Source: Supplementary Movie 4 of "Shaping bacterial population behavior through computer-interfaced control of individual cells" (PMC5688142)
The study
The authors grow Escherichia coli in a microfluidic "mother machine" (narrow growth channels), image each channel's mother cell every 6 min and project green or red light onto it. Through the CcaSR system, green light activates and red light deactivates a promoter driving Cerulean CFP. YFP is constitutive and used for outlines.

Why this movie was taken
It shows two sample cells with constant CFP targets, 20 a.u. (cell 1) and 10 a.u. (cell 2). Control is first open loop (OL, precomputed light), then individual closed loop (iCL, light adjusted from each cell's own measurements) after loop 230 (dashed line). Top two panels: CFP (cyan), yellow outlines of mother and daughters from YFP, grey box = measurement region (about 2.6 × 5.2 µm); the red/green strip below each is probably the light sequence. Third panel: CFP fluorescence (cell 1 purple, cell 2 teal; red lines, targets). Bottom: controller-estimated responsiveness. The x axis counts 6 min loops, about 100 to 380; frames appear to be one per loop. No scale bar.

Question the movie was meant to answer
How does each cell's CFP level compare with its target under the two control modes?

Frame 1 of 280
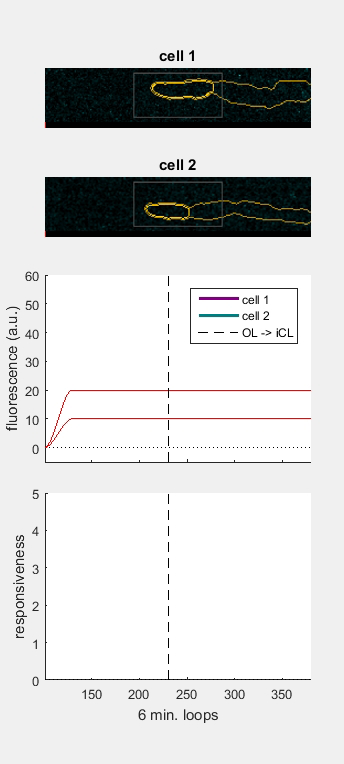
Each mother cell is an E. coli held at the closed end of a growth channel, feeding daughters toward the exit as it grows and divides. Its light switch is CcaS, a membrane sensor kinase that, in other work, phosphorylates the regulator CcaR under green light; phosphorylated CcaR then activates the promoter, here driving Cerulean CFP. Red light returns CcaS to its inactive state. Red light can stop synthesis but does not destroy CFP already made, so a stable reporter would fall mainly by dilution during growth, making overshoot slow to correct. Cells also differ in sensor abundance, expression capacity and growth rate, so the same light need not give the same CFP. The experiment asks whether feedback from each cell's own CFP can compensate where precomputed light cannot.

Both promoters now appear essentially off: CFP inside the mothers and daughters is indistinguishable from background, and a sliver of red at the start of each light strip fits a repressed starting state, probably from earlier red exposure. Cell 1 is about 3.6 µm long and cell 2 about 2.6 µm, judged from the measurement box, so they are probably at different points in their division cycles. The targets begin near zero and ramp to 20 and 10 by about loop 128; no CFP or responsiveness trace has yet been drawn.

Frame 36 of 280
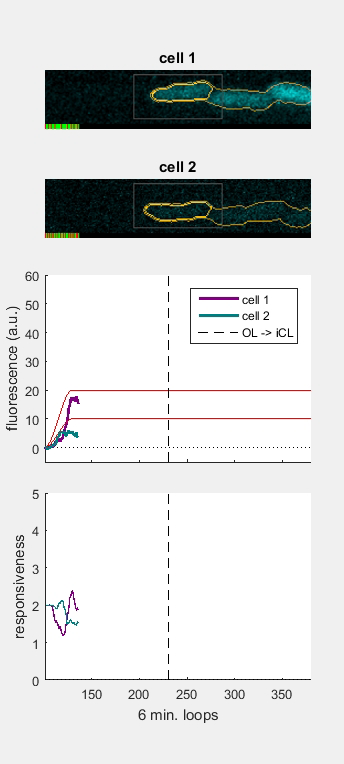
Both E. coli lineages have switched on the CcaSR promoter, but each makes less CFP than its target under the same open-loop logic. Cell 1, given mostly green light, responded slowly, reaching only about 3 a.u. by loop 118. It then climbed to about 17 within roughly an hour and now sits near 16. Cell 2, given a more mixed red/green sequence, rose earlier but stalled near 5 and has slipped to about 4, less than half its target of 10.

Transcription, translation and Cerulean maturation probably contribute to the delay, but cell 1's late surge suggests that its expression capacity also changed. Cell 2's plateau fits synthesis roughly balanced by growth dilution. Cell 1's relatives nearer the exit are brighter than the mother, so expression varies within the lineage, although their light exposure may differ.

The responsiveness estimate follows these swings: cell 1 dips to 1.2, rebounds to 2.4 and returns to about 1.9, while cell 2 falls from about 2.1 to 1.5. In open loop, none of this corrects the light.

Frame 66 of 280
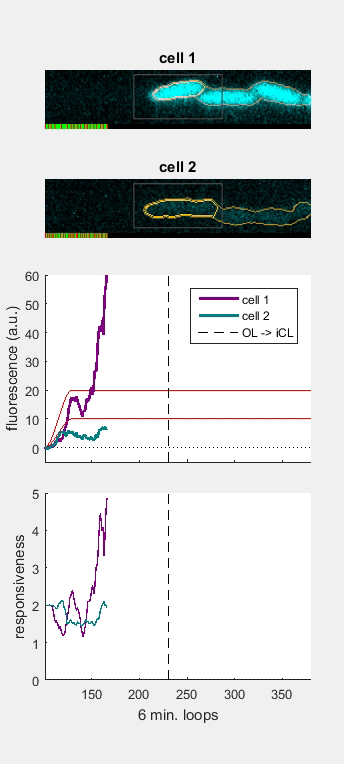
Cell 1 has swung from below its target to roughly three times above it, while cell 2 stays below its own. Cell 1's CFP first slipped from 16 to about 12 over half an hour, about the rate expected if growth dilution outpaced weak synthesis. It then reversed, crossing 20 near loop 151 and reaching 60, the top of the axis, by loop 166. The mother kept doubling its length in roughly 35 min and dividing (about 2.4 to 4.2 µm between loops 151 and 156), so arrested dilution cannot explain the rise; synthesis must have increased sharply. Its daughters kept brightening in step with it after separating. At this growth rate nearly every cell in view by loop 166 descends from the mother of loop 151, so the daughters share her CFP as well as any change in sensor or regulator levels and are not independent evidence of its cause.

Cell 2 drifted down to about 3, then recovered to 7, still growing and dividing. Its recovery fell within cell 1's surge, so an influence common to both channels may have contributed, though cell 1 gained far more.

Cell 1's light remains mostly green despite the overshoot, as expected without feedback. Its responsiveness estimate climbs from 1.2 to 4.9, against about 2 for cell 2, but probably derives from these CFP traces, so it describes the change without identifying its cause.

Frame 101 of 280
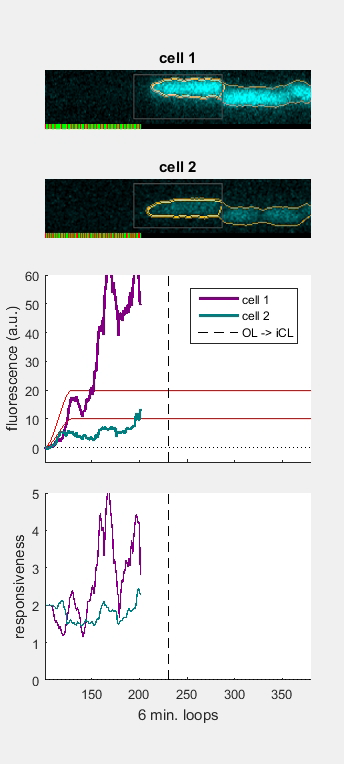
Cell 1's promoter output is now swinging well above its target, while cell 2 has finally crossed its own. Cell 1's CFP went off the 60 a.u. axis, eased to about 45 by loop 180, exceeded 60 again around loop 197 and now reads 50 in a brief dip. Mother 1 keeps dividing and doubles its length in about 35–40 min. Between loops 171 and 180 dilution alone would have more than halved its CFP, yet only about a quarter was lost, so the promoter stayed active even during the fall; the second rise needs stronger synthesis still.

Cell 2 hovered near 7, then went from about 7.5 to 13 after loop 195, as its mother elongated from about 2.9 to 4.4 µm. Total CFP therefore rose more than twofold, a real burst of synthesis. The last step, 10 to 13 within one loop, is too abrupt for expression alone and probably reflects the cell coming back into focus. The one-loop notches, at loop 176 in cell 2 and loop 178 in cell 1, are not simultaneous; cell 2's coincides with a blurred, swollen outline, so it is probably focus too.

Both cells rise together around loops 195–203 under different light sequences, so an influence shared by the channels remains possible. Cell 1's responsiveness swings between about 5 and 1.7, cell 2's between 1.5 and 2.4. Without feedback, neither cell settles at its target.

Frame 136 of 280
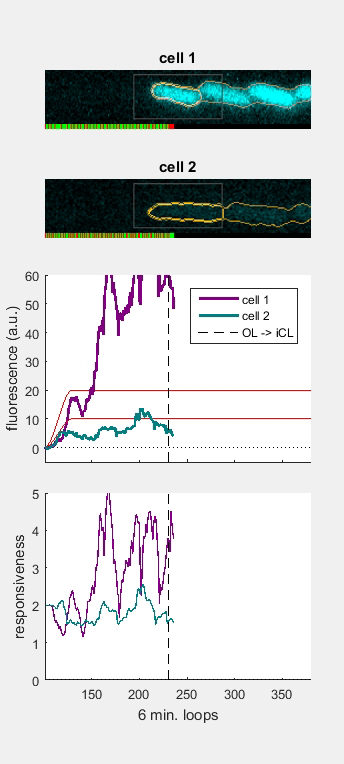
Feedback has just taken over, and the two lineages now receive opposite commands: unbroken red for cell 1, which carries too much CFP, and unbroken green for cell 2, which has too little. Open loop left both far from target. Cell 1 was off the 60 a.u. axis for about an hour and a half, then read about 55–60 until the switch. Cell 2's excursion to 13 near loop 203 decayed to just under 6 by loop 230. That decay halves CFP in over two hours, whereas mother 2 doubles its length in about 40 min, so cell 2 was still making CFP, only too little to replace what growth diluted.

About six loops into feedback, cell 1 is near 50 and cell 2 has slipped further, to about 4.5. Cell 1 held near 60 through the switch and began falling within about three loops of red light, while its mother went on growing and dividing as before, so a loss of synthesis exposed by dilution fits well. Cell 1 also dipped to about 55 an hour earlier under open loop, however, so a fall this short does not yet establish repression. Cell 2's continued fall under green fits the lag of CcaR activation, expression and Cerulean maturation. Its responsiveness estimate is only about 1.5, against nearly 4 for cell 1.

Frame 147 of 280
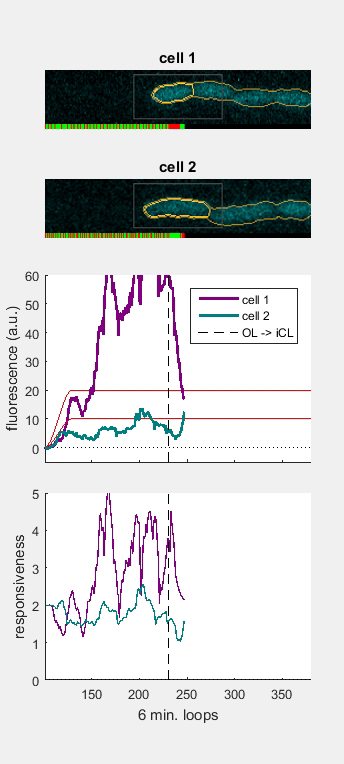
Feedback is now steering both lineages, and both cross their targets from opposite sides. Cell 1's CFP falls smoothly from about 48 to 17, halving roughly every 45 min. Its mother lengthens from about 2.9 to 5.2 µm in 30 min and then divides, so growth dilution with little new synthesis can account for the whole decline without CFP breakdown. The sustained fall, shared by the daughters, makes repression by red light more credible than it was at the switch.

Cell 2 bottoms near 3 around loop 238, then accelerates to 12 while still growing, so synthesis must now outpace dilution. The delay of about 50 min after green began probably reflects CcaR activation, expression and Cerulean maturation.

The controller reverses each light before its target is reached: cell 1 gets green near 25, cell 2 red near 8. This suggests it anticipates the lag, though both still overshoot slightly. The responsiveness estimates converge, to about 2.1 and 1.6.

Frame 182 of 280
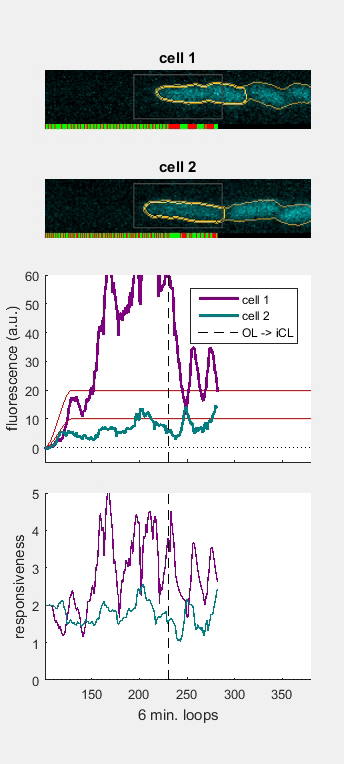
Feedback now holds both lineages near their targets on average, but neither settles, which looks like delayed negative feedback. Cell 1 dips to about 14 and then overshoots twice to about 35, with a trough near 17 between; the peaks are nearly two hours apart. After its light turns red near loop 251, CFP keeps rising for roughly half an hour, probably as existing mRNA is translated and Cerulean matures. The latest fall, from about 35 to 20, accompanies mother 1's elongation from about 3.0 to 5.3 µm in 36 min, so growth dilution alone explains it.

Cell 2 peaks near 14, drops to about 6, then lingers below 10 for more than two hours under mixed light before climbing again to 14. Its responsiveness estimate falls to about 1.2 and recovers to 2.4, so expression capacity may be drifting as well. Some of the single-loop dips in its trace come when the cell is blurred, so they are not losses of CFP. Red light has returned, but CFP has yet to fall.

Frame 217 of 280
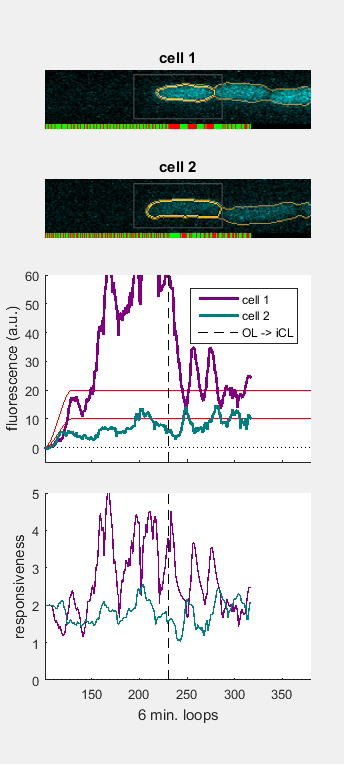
Feedback now holds both lineages closer to target, and cell 1 swings less than before. Cell 1's CFP bottoms near 14–15, recovers under a block of green, then stays within about 15–22 for roughly two hours. Its light meanwhile changes from long single-colour blocks to rapid red/green alternation, probably keeping synthesis near the level that growth dilution removes. Mother 1 keeps dividing but has changed: it is now about 3.2 µm just after division, against 2.4 µm under open loop, and doubles its length in about 43 min rather than 35. Dilution is therefore weaker than before, as can happen in ageing mother cells in similar devices (PMC10923782). The calmer stretch may reflect steadier expression capacity as much as better control: its responsiveness estimate settles near 2. The late climb to 25, met with more red, shows that drift persists.

Cell 2's CFP falls from 14 to below 9 after red, mostly within about 20 min. That is faster than its growth could dilute it, so focus or measurement probably adds to a real decline. It then swings between 8 and 13, ending near 10. It stays near 12 while its mother lengthens from about 3.1 to 5.3 µm, so synthesis must be matching dilution; the fall by a third in one loop right afterwards is again too abrupt for dilution. Cell 1's relatives near the exit are brighter at times, so the setpoint does not extend uniformly through the lineage.

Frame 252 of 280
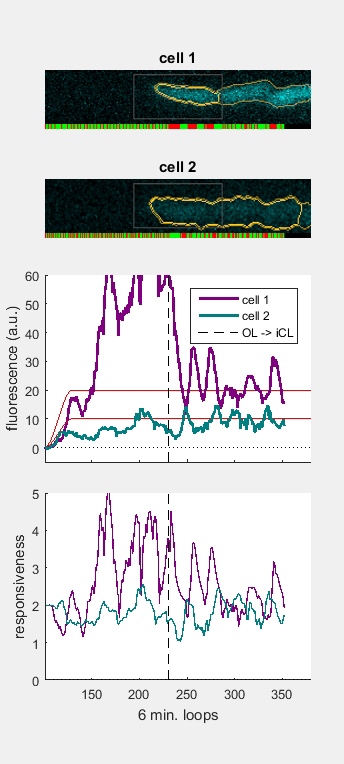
Feedback keeps returning both lineages toward target, but cell 1's expression has surged again after a calmer stretch. Cell 1's CFP first drops from 25 to about 16. It then holds at 16–18 while mother 1 lengthens from about 3.4 to 5.5 µm in 36 min, so synthesis was already offsetting dilution under mostly green light. CFP then climbs to about 31 within roughly half an hour, and the daughters brighten too. Delayed output from that green light probably combined with higher expression capacity; the responsiveness estimate jumps from 1.7 to 3.2.

Red light begins while CFP is still climbing, and after the peak CFP halves to about 16 in roughly an hour. Mother 1 now takes about 45–50 min to double its length, so this is what dilution with little synthesis would predict. Green has now returned.

Cell 2 varies less, dipping to about 6.5, peaking near 14 and ending around 8. Its roughly 9 µm outline in the present view is not filamentation: the cell is blurred, the outline is swollen as well as long, and mother and daughter are probably merged at about the time of division.

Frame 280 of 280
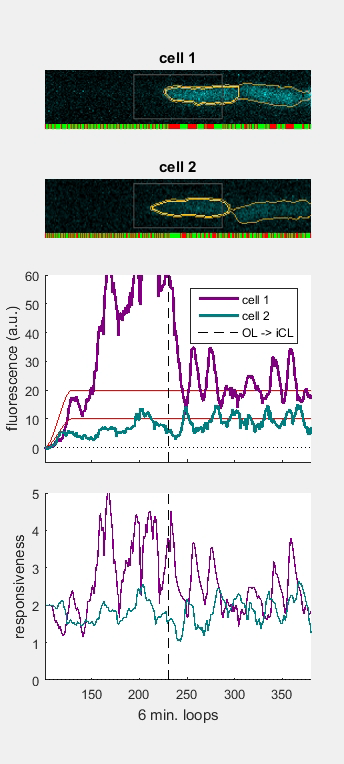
Feedback still brings both lineages back toward target, but delay and drifting expression keep causing excursions. Cell 1's CFP doubles from 15 to about 31 in roughly 30 min while mother 1 lengthens from about 3.8 to 5.7 µm. Total CFP therefore rises about threefold, a burst of synthesis that probably reflects the preceding green light acting as responsiveness climbs to 3.8. After peaking near 34, CFP halves in about 50 min under red, as the mother grows and divides, then levels near 17–20 once green returns. Mother 1 still takes about 45 min to double and is 3.3–3.8 µm after division, so growth dilutes overshoots more slowly than under open loop; the steepest part of this fall is slightly faster than that growth, but too brief to show CFP breakdown. This peak matches the first feedback overshoots, so the oscillation is intermittent rather than progressively damped.

Cell 2 rises from 8 to nearly 15, then falls to about 6 as its mother keeps dividing and responsiveness drops to 1.3.

Open loop left cell 1 at up to three times its target or more, and cell 2 mostly below its own. Feedback keeps both fluctuating around 20 and 10, correcting cell differences without abolishing noise.

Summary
Each *E. coli* mother sets its CFP level by balancing light-driven synthesis against dilution by growth. Green light activates CcaSR and red light deactivates it, but existing CFP persists, so corrections lag. The movie spans about 28 h (loops 100–380). Both cells began dark. Under open loop, cell 1 climbed to about 17, slipped to 12, then surged past 60 by loop 166 (about 6.5 h) and stayed far above target. Cell 2 mostly made 3–8, with an excursion to 13 near loop 203. Both mothers kept dividing, doubling their length in about 35 min (cell 1) and 42 min (cell 2). When feedback began at loop 230 (about 13 h), cell 1 received sustained red and cell 2 sustained green. By loop 247, under 2 h later, cell 1 had fallen to 17 at a dilution-like rate and cell 2 had risen to 12. Over the remaining 13 h, both fluctuated around their targets, cell 1 between about 14 and 35 (mean 22) and cell 2 between about 5 and 15 (mean just under 10). Neither settled, probably because expression delay and drifting expression capacity outran correction. Cell 1 also aged or adapted: by the end it was about 3.4 µm after division instead of 2.4 µm and took about 45 min to double.

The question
Open loop missed both targets in opposite directions: cell 1 first undershot, then reached at least three times 20, while cell 2 spent about four fifths of loops 130–230 below 10 (frames 36–136; frame 66 shows the divergence). Individual feedback brought both to target within about 2 h (frame 147) and kept them fluctuating nearby (frames 182–280), although cell 1 still peaked near 35 and cell 2 sometimes dipped to 5–7. The typical (root-mean-square) error fell from at least 30 to about 6 units in cell 1, and from about 4 to 2.5 in cell 2. The movie answers clearly for these two cells. It answers only partly in general: there are two cells, chosen as samples, each with feedback always second and no parallel open-loop control here, and cell 1's highest values are cut off by the axis. Another movie of the study (Supplementary Movie 3) supports the diagnosis: two cells given identical open-loop light rose to about 60 and 33 against a target of 20. Some one-loop dips in cell 2, down by about a quarter, come with blurred, swollen outlines and are probably focus, so part of its apparent noise is optical.

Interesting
First, cell 1's open-loop surge ran through its daughters while growth continued. This could mean inherited changes in CcaS, CcaR or plasmid dose, but the daughters descend from the mother within the hour and so share her CFP. Cell 2 rose more modestly over the same loops (about 153–161), and both rose again near 195–203 under different light, so an influence common to the channels is also possible. I am fairly sure that synthesis rose, but unsure why. Tagged CcaR, copy-number reporters and a second constitutive promoter, followed through the lineage and in neighbouring channels, would separate specific from global causes.

Second, under feedback cell 1 overshot in pairs, near loops 257 and 275, then 341 and 359, about 1.8 h apart. A different feedback-controlled cell (Supplementary Movie 2) also overshot twice about 1.8 h apart after its target stepped up to 20, which favours delayed feedback. Bursts of expression capacity could still contribute; the responsiveness estimate rises with CFP and cannot decide. Confidence is moderate. Replaying cell 1's light sequence to other cells, or changing controller delay, would test it.

Third, cell 1's CFP fell with half-times of about 41–47 min in four red-light falls, close to or slightly longer than the 36–50 min in which its mother doubled its length. This is consistent with dilution by growth and little breakdown, as reported for GFP under the same light system (PMC10923782). The last fall was briefly faster, about 36 min, while growth took about 45 min, so a small extra loss is not excluded. I am fairly confident. Slowing growth with poorer medium under red should slow the decline proportionally; a persistent fall would point to degradation or bleaching.

